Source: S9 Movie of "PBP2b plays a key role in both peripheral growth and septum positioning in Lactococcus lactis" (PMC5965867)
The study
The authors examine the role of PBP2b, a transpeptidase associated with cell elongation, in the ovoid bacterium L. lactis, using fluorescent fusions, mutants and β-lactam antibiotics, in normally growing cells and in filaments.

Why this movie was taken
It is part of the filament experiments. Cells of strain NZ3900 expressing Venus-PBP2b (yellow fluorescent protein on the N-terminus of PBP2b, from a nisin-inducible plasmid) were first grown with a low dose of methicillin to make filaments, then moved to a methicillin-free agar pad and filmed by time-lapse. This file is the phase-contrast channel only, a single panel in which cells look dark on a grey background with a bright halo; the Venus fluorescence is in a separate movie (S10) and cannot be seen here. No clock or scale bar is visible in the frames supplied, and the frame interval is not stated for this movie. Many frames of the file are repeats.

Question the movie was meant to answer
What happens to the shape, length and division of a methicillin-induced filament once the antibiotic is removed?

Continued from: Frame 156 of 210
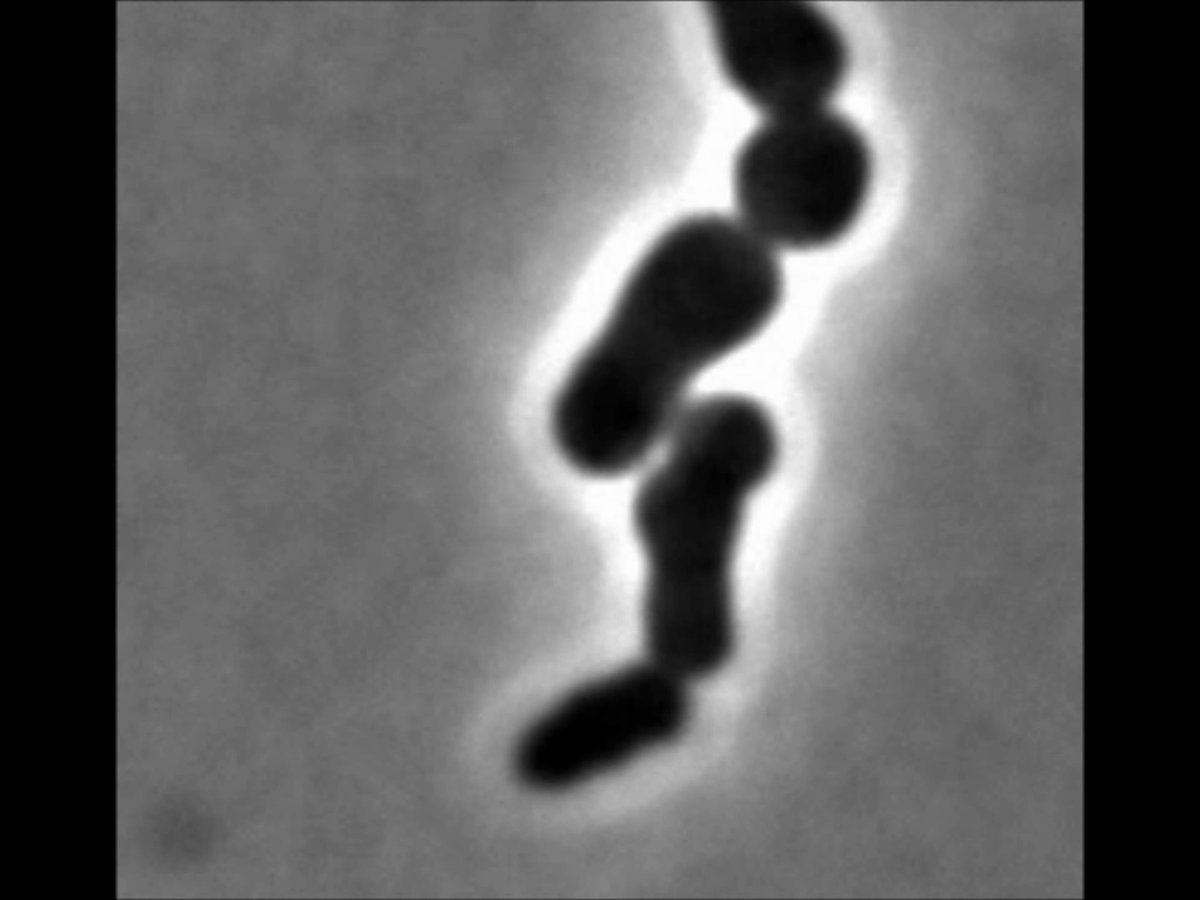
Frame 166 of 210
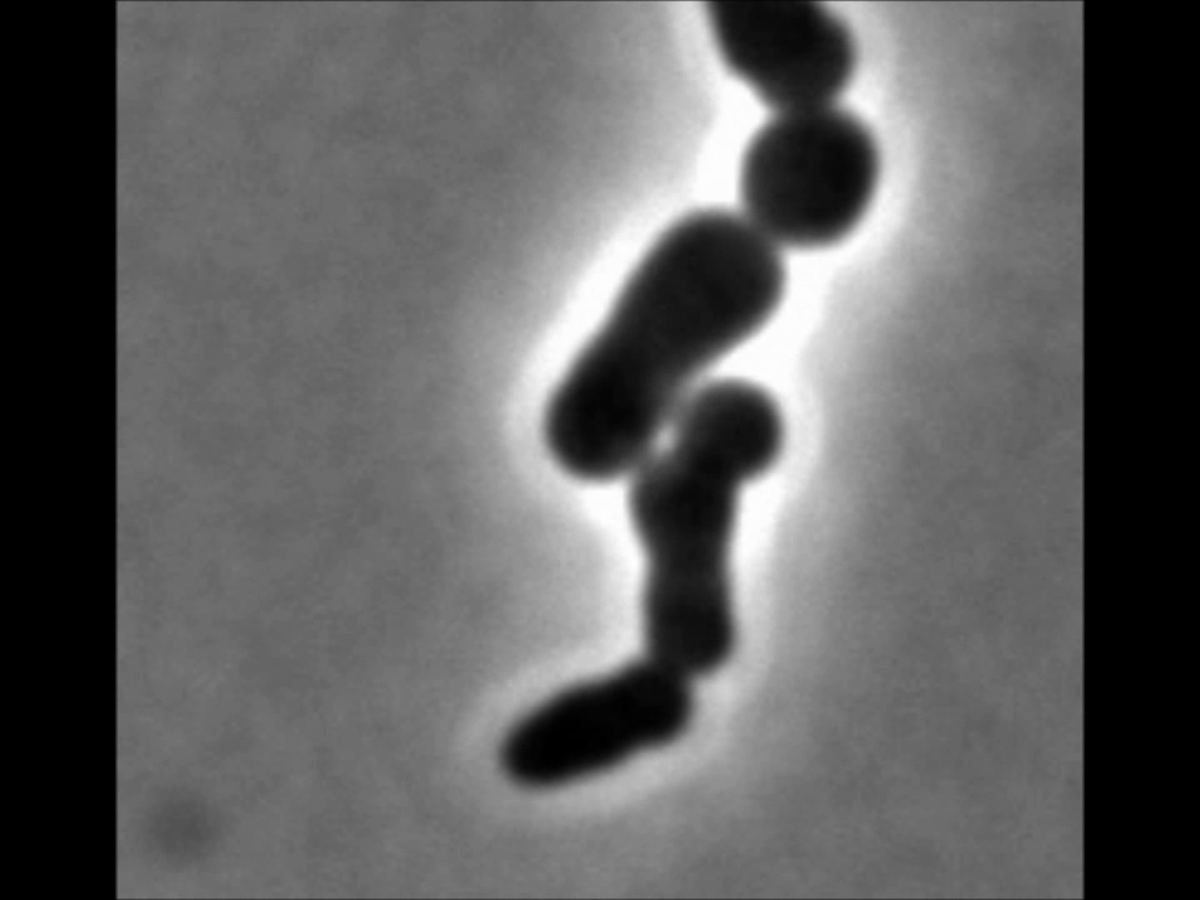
The lower unit is now constricting near its upper pole, which answers the test set earlier: the body has narrowed across both notches while the lobe beyond has become almost round. A simple bend should only have shifted, so a new division site is the better reading, probably FtsZ-guided septal synthesis shaping a new pole. The lobe has also pushed farther along the middle unit, and a clear gap has opened between them. Contact remains only near the shoulder, consistent with hydrolases having split most of their shared wall.

Elongation continues: the ovoid tip is roughly 6% longer and the middle unit a few per cent longer, both with little change in width, so peripheral synthesis probably persists in cells that are not visibly septating. The middle unit's waist has become only about a tenth slimmer since the chain first formed and still carries no sharp notch, although it is an older mark than the lobe's notches. Sites therefore do not mature simply in order of appearance. The near-spherical daughter remains wide and attached to the unit above.

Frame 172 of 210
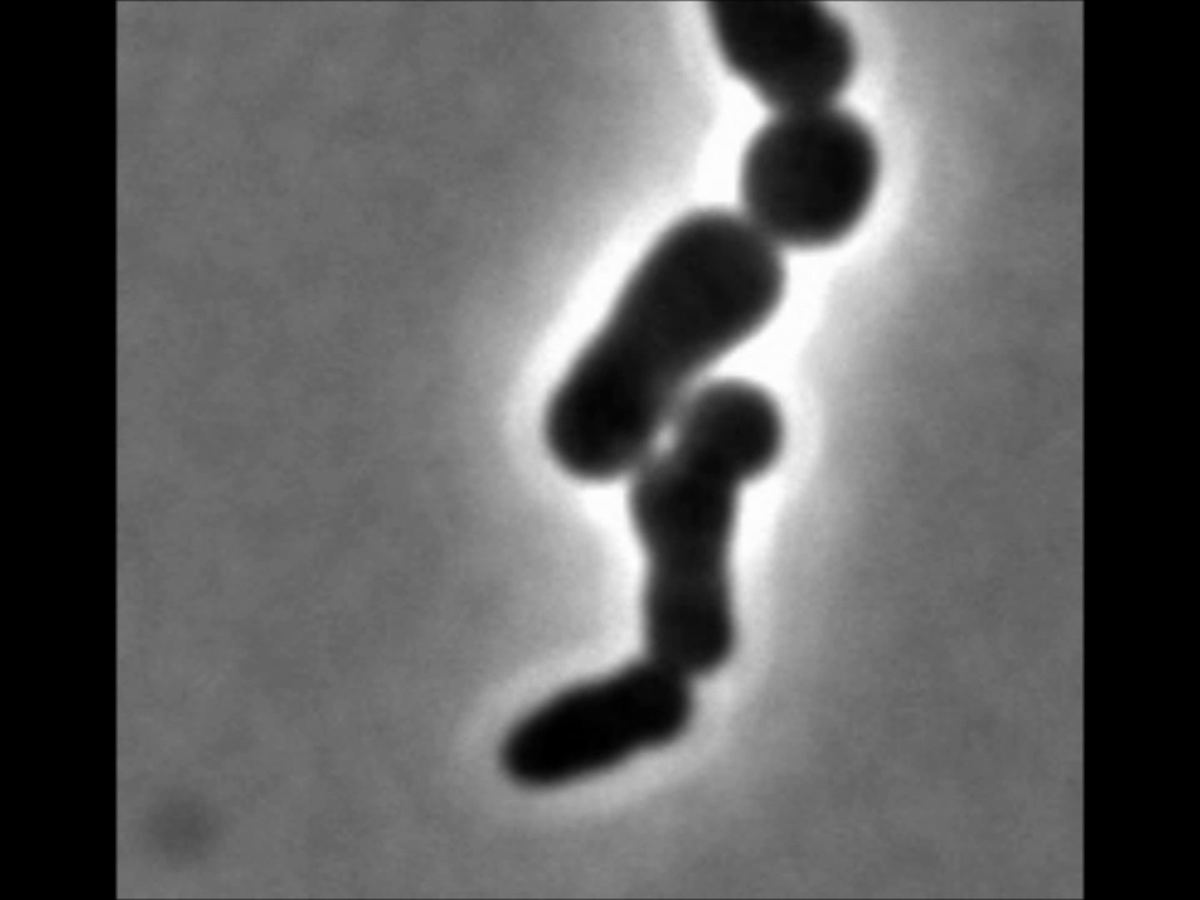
The chain shows no visible growth, constriction or separation over this interval: the rounded lobe of the lower unit keeps its neck, its gap from the middle unit is no wider, and every hinge holds its angle. This is probably one stored exposure repeated, so it does not mean that wall synthesis or splitting has paused.

The ovoid tip is informative as it stands. It is now more than twice as long as wide, yet has no clear paired constriction at its middle, only a slight shoulder near its hinge. Peripheral elongation therefore seems to be running ahead of septation in this cell, even though the lower unit's lobe and the swollen segment show that septal synthesis works elsewhere in the chain. Whether this reflects slower local recovery from methicillin or simply a cell early in its cycle cannot be told here; a waist forming at its middle later would favour ordinary cycle timing.

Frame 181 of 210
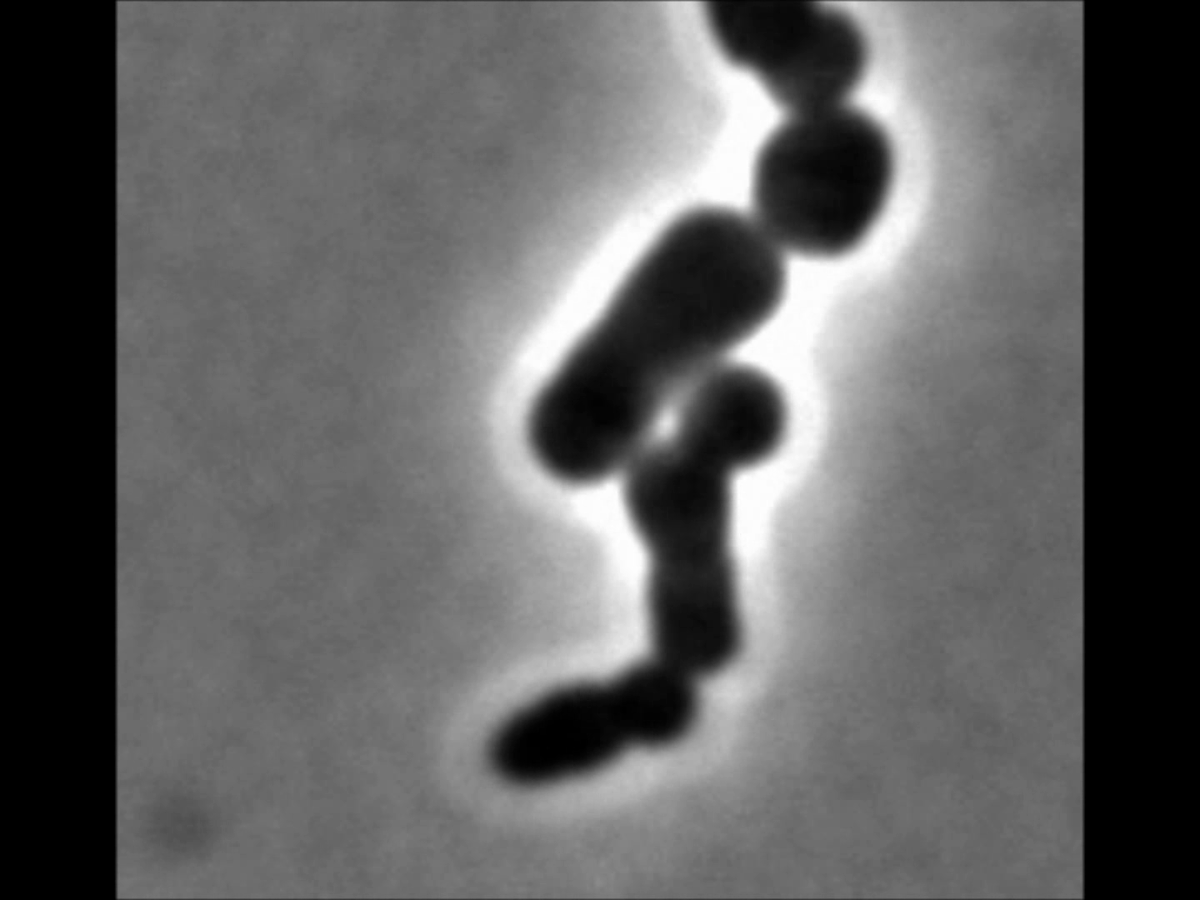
The ovoid tip has begun to divide, so the cell that had been elongating without a clear waist is now septating too. Notches on both sides have cut in where it had only a slight shoulder, setting off a short rounded lobe beside the hinge and a longer outer part. This argues against a lasting septal block there. The site is off-centre, however, so it only partly meets the midcell test for ordinary cycle timing; FtsZ may have assembled at an older wall mark, or the two halves may have grown unequally.

The unit above the near-spherical daughter has also gained a notch and a bulging lobe, probably another division site, though the image edge cuts this cell off. The tip, the middle unit and the lower unit are each about 5–8% longer. The daughter of the swollen segment has lengthened similarly without widening and is becoming ovoid rather than round, so peripheral synthesis has probably taken over again in it after division. The lower unit's round lobe has slid farther along the middle unit as the gap between them widened. The middle unit's waist still lags. All this appears in one step, and complete detachment remains unproven.

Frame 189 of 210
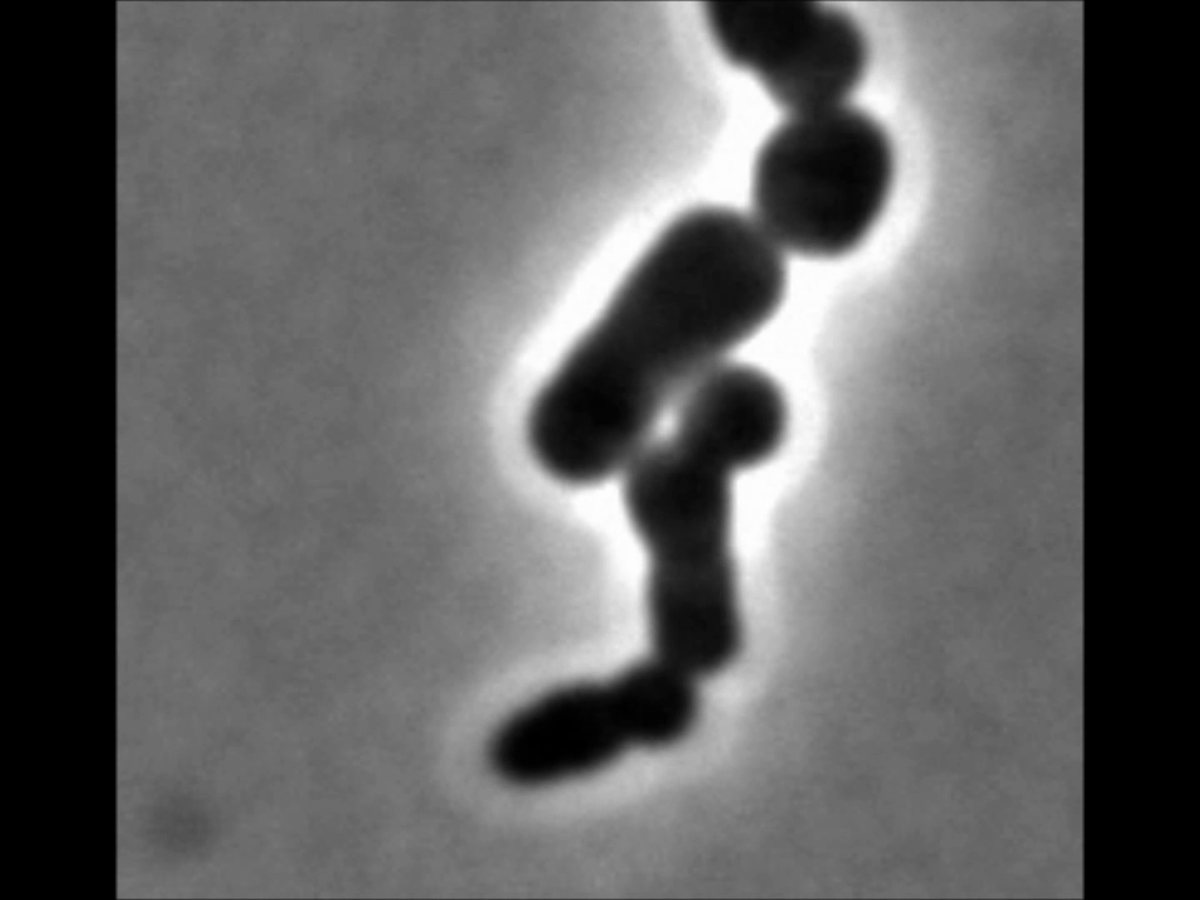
The chain shows no visible growth, constriction or separation over this interval: every hinge, neck and gap between cells is unchanged. This is probably one stored exposure repeated, so it does not mean that wall synthesis or splitting has paused.

The lower unit, as it stands, helps settle an older question. Below its shoulder it narrows to a waist and then widens again slightly toward the hinge with the tip, with small indentations on both sides and a faint paler band across it. An inherited step from wide methicillin-era wall to slim wall should narrow without widening again, so the doubt I raised at frame 151 now looks too strong and a young division site is the better reading. The band could be an early cross-wall, but phase contrast cannot separate that from a slightly thinner waist. If so, this unit is probably preparing a second division before its round upper lobe has separated.

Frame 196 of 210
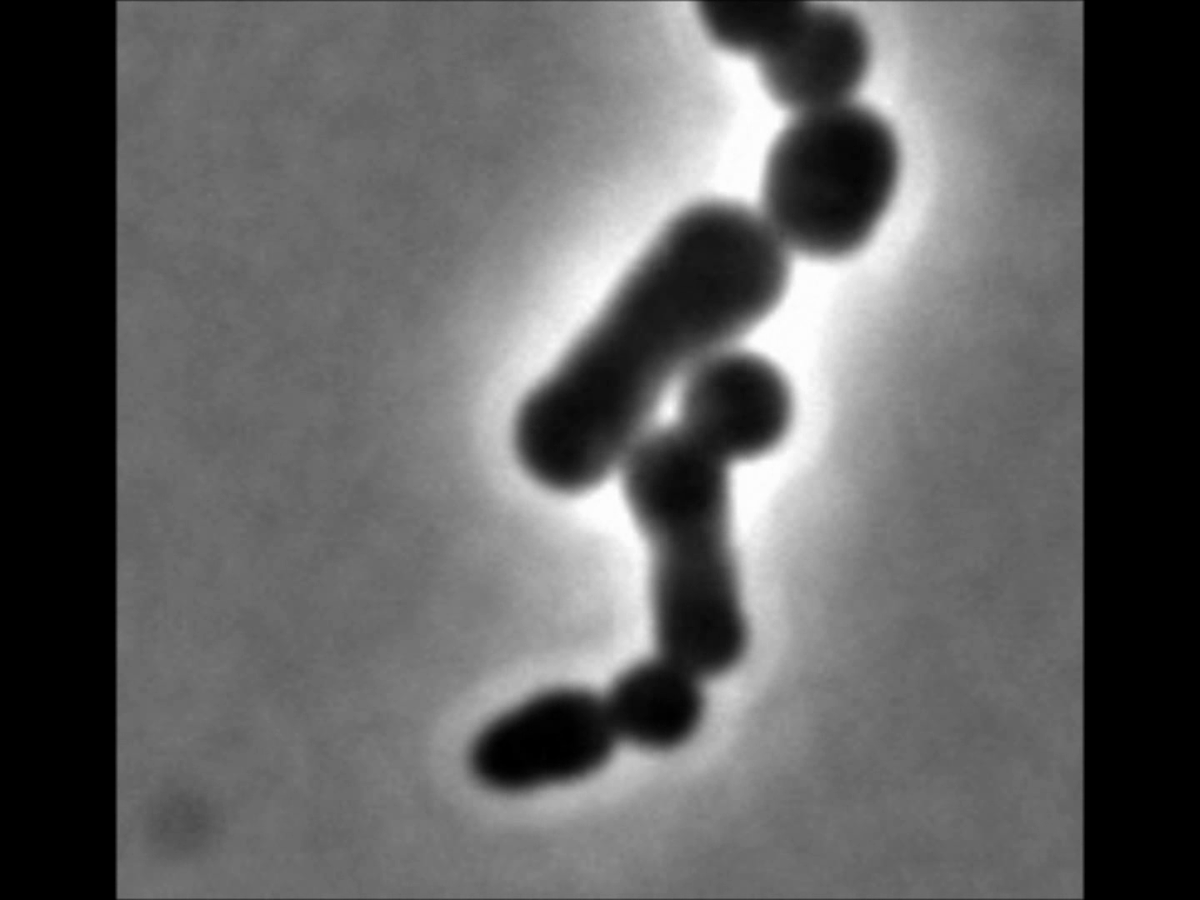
The ovoid tip has almost finished dividing: septal synthesis has turned its off-centre notches into a thin neck between a small, nearly spherical cell and a longer ovoid one. This confirms a real division site and shows that the filament's slim end can now produce compact cells. The two daughters differ clearly in length, so recovery of division has not restored even partitioning here.

Other septa are maturing too. The lower unit's upper lobe is now round, with a tighter neck, and the lobe of the cell cut by the image edge has also rounded. The middle unit is several per cent longer, and its long-delayed waist is now about a sixth slimmer than when the chain formed while its upper lobe has kept its width. This has been a gradual slimming, and no sharp notch has formed, so it looks more like wall made at a narrower diameter than septation.

Lower down the lower unit, the whole waist zone has become paler and looks narrower, though its outer edge has moved little and the separate pale band is no longer distinct. In the paired fluorescence movie (S10) a PBP2b focus sits at this waist, which supports a site of wall synthesis there, but an early cross-wall cannot be distinguished from a thinner waist. The cells remain in close contact, and complete detachment is unproven.

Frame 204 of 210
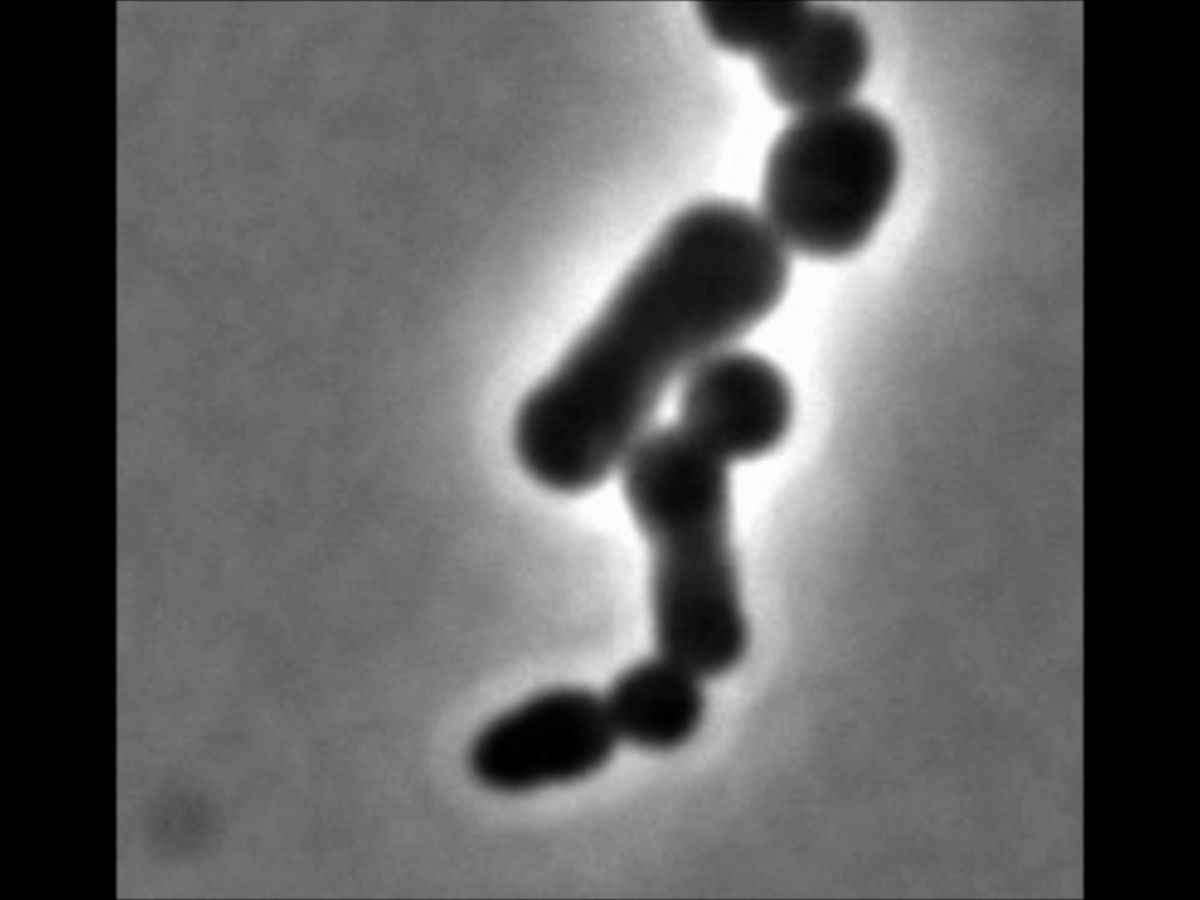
The chain shows no visible growth, constriction or separation over this interval: every neck, hinge and gap between cells is unchanged. This is probably one stored exposure repeated, so it does not mean that wall synthesis or splitting has paused.

As it stands, the chain shows how far recovery has gone. The original filament is now partitioned into about eight rounded or elongated bodies, some still joined by necks, with no sign of lysis. Septal synthesis has therefore probably recovered at many sites, while splitting of shared wall lags and keeps the cells together. Normal shape has not returned throughout: the daughter of the swollen segment, now more ovoid than round, and the upper lobe of the middle unit remain the widest parts, probably a legacy of wall made under methicillin. The middle unit is about three times as long as wide, with only a broad, smooth waist, so elongation has clearly outrun septation there. Whether it will divide at that waist remains open.

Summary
*L. lactis* grows by inserting peptidoglycan around midcell: peripheral synthesis lengthens the cell, septal synthesis closes the cross-wall, and hydrolases then split the daughters. Methicillin had probably blocked septation more than elongation, leaving one undivided filament with an uneven width and shallow waists (frame 1). The frame interval is unstated and the file holds 14 exposures, each repeated for 15 frames, so timing can be given only by frame number and every change appears as a step.

After drug removal the filament first lengthened by about a tenth and gained notches (frame 18). By frames 31–51 division had resumed, with a hinged ovoid tip and deep constrictions elsewhere. By frame 61 the filament was a chain of four linked units, which kept elongating while their junctions opened like hinges (79–96). The swollen segment then pinched off a near-spherical daughter (110–136), the lower unit pinched off a round lobe (151–166), and the tip divided off-centre (181–196). By frame 204 about eight bodies remained in close contact, without visible lysis. The middle unit still had only a broad, smooth waist.

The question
Once methicillin is removed, the filament keeps elongating and resumes division at several sites, turning into a chain of shorter, rounder cells. Frames 1, 51, 96, 166 and 204 show this sequence. Recovery is incomplete and uneven: the widest wall stays wide, the middle unit stays long, and daughters differ in size.

The movie answers clearly for this filament's shape and division, but only partly overall. Total length cannot be followed once the upper end leaves the field, rates are unavailable, and this is one filament with no untreated or drug-maintained control. Phase contrast cannot prove septum closure or detachment, and PBP2b's location has to be taken from the paired fluorescence movie (S10).

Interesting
1. Several later divisions cut a short, round body from a pole made by a recent division (frames 136, 166, 196). In S10, PBP2b already crosses the first two of these sites at frame 46, long before either shows a notch, so closely spaced sites set up early explain them better than unequal growth. The pattern is fairly clear, its cause still a guess. Label FtsZ and DNA from drug treatment onward, checking whether each round cell inherits a nucleoid.

2. The midlength waist, visible at frame 1, never closes, while later notches do. In S10, PBP2b bands sit beside the waist from the start, near the sites that divide first, and later in the two lobes of the middle unit, with least signal at the waist. The site has probably been passed over in favour of new zones on either side; in pneumococcus FtsZ rings likewise move out from old septa to new equators [PMC6386697]. I am confident of the delay, moderately of this reading. Follow FtsZ and PBP2x there, with fluorescent D-amino acids to show wall synthesis.

3. The middle unit's waist slims by about a sixth between frames 46 and 204 without a sharp notch, while its upper lobe and the swollen segment's daughter keep their width. Excess girth may stay where it was laid down under methicillin, with later wall made narrower. Confidence is low, since halo and focus affect apparent width. Measure membrane-labelled widths in many filaments, with PBP2b depleted or retained.

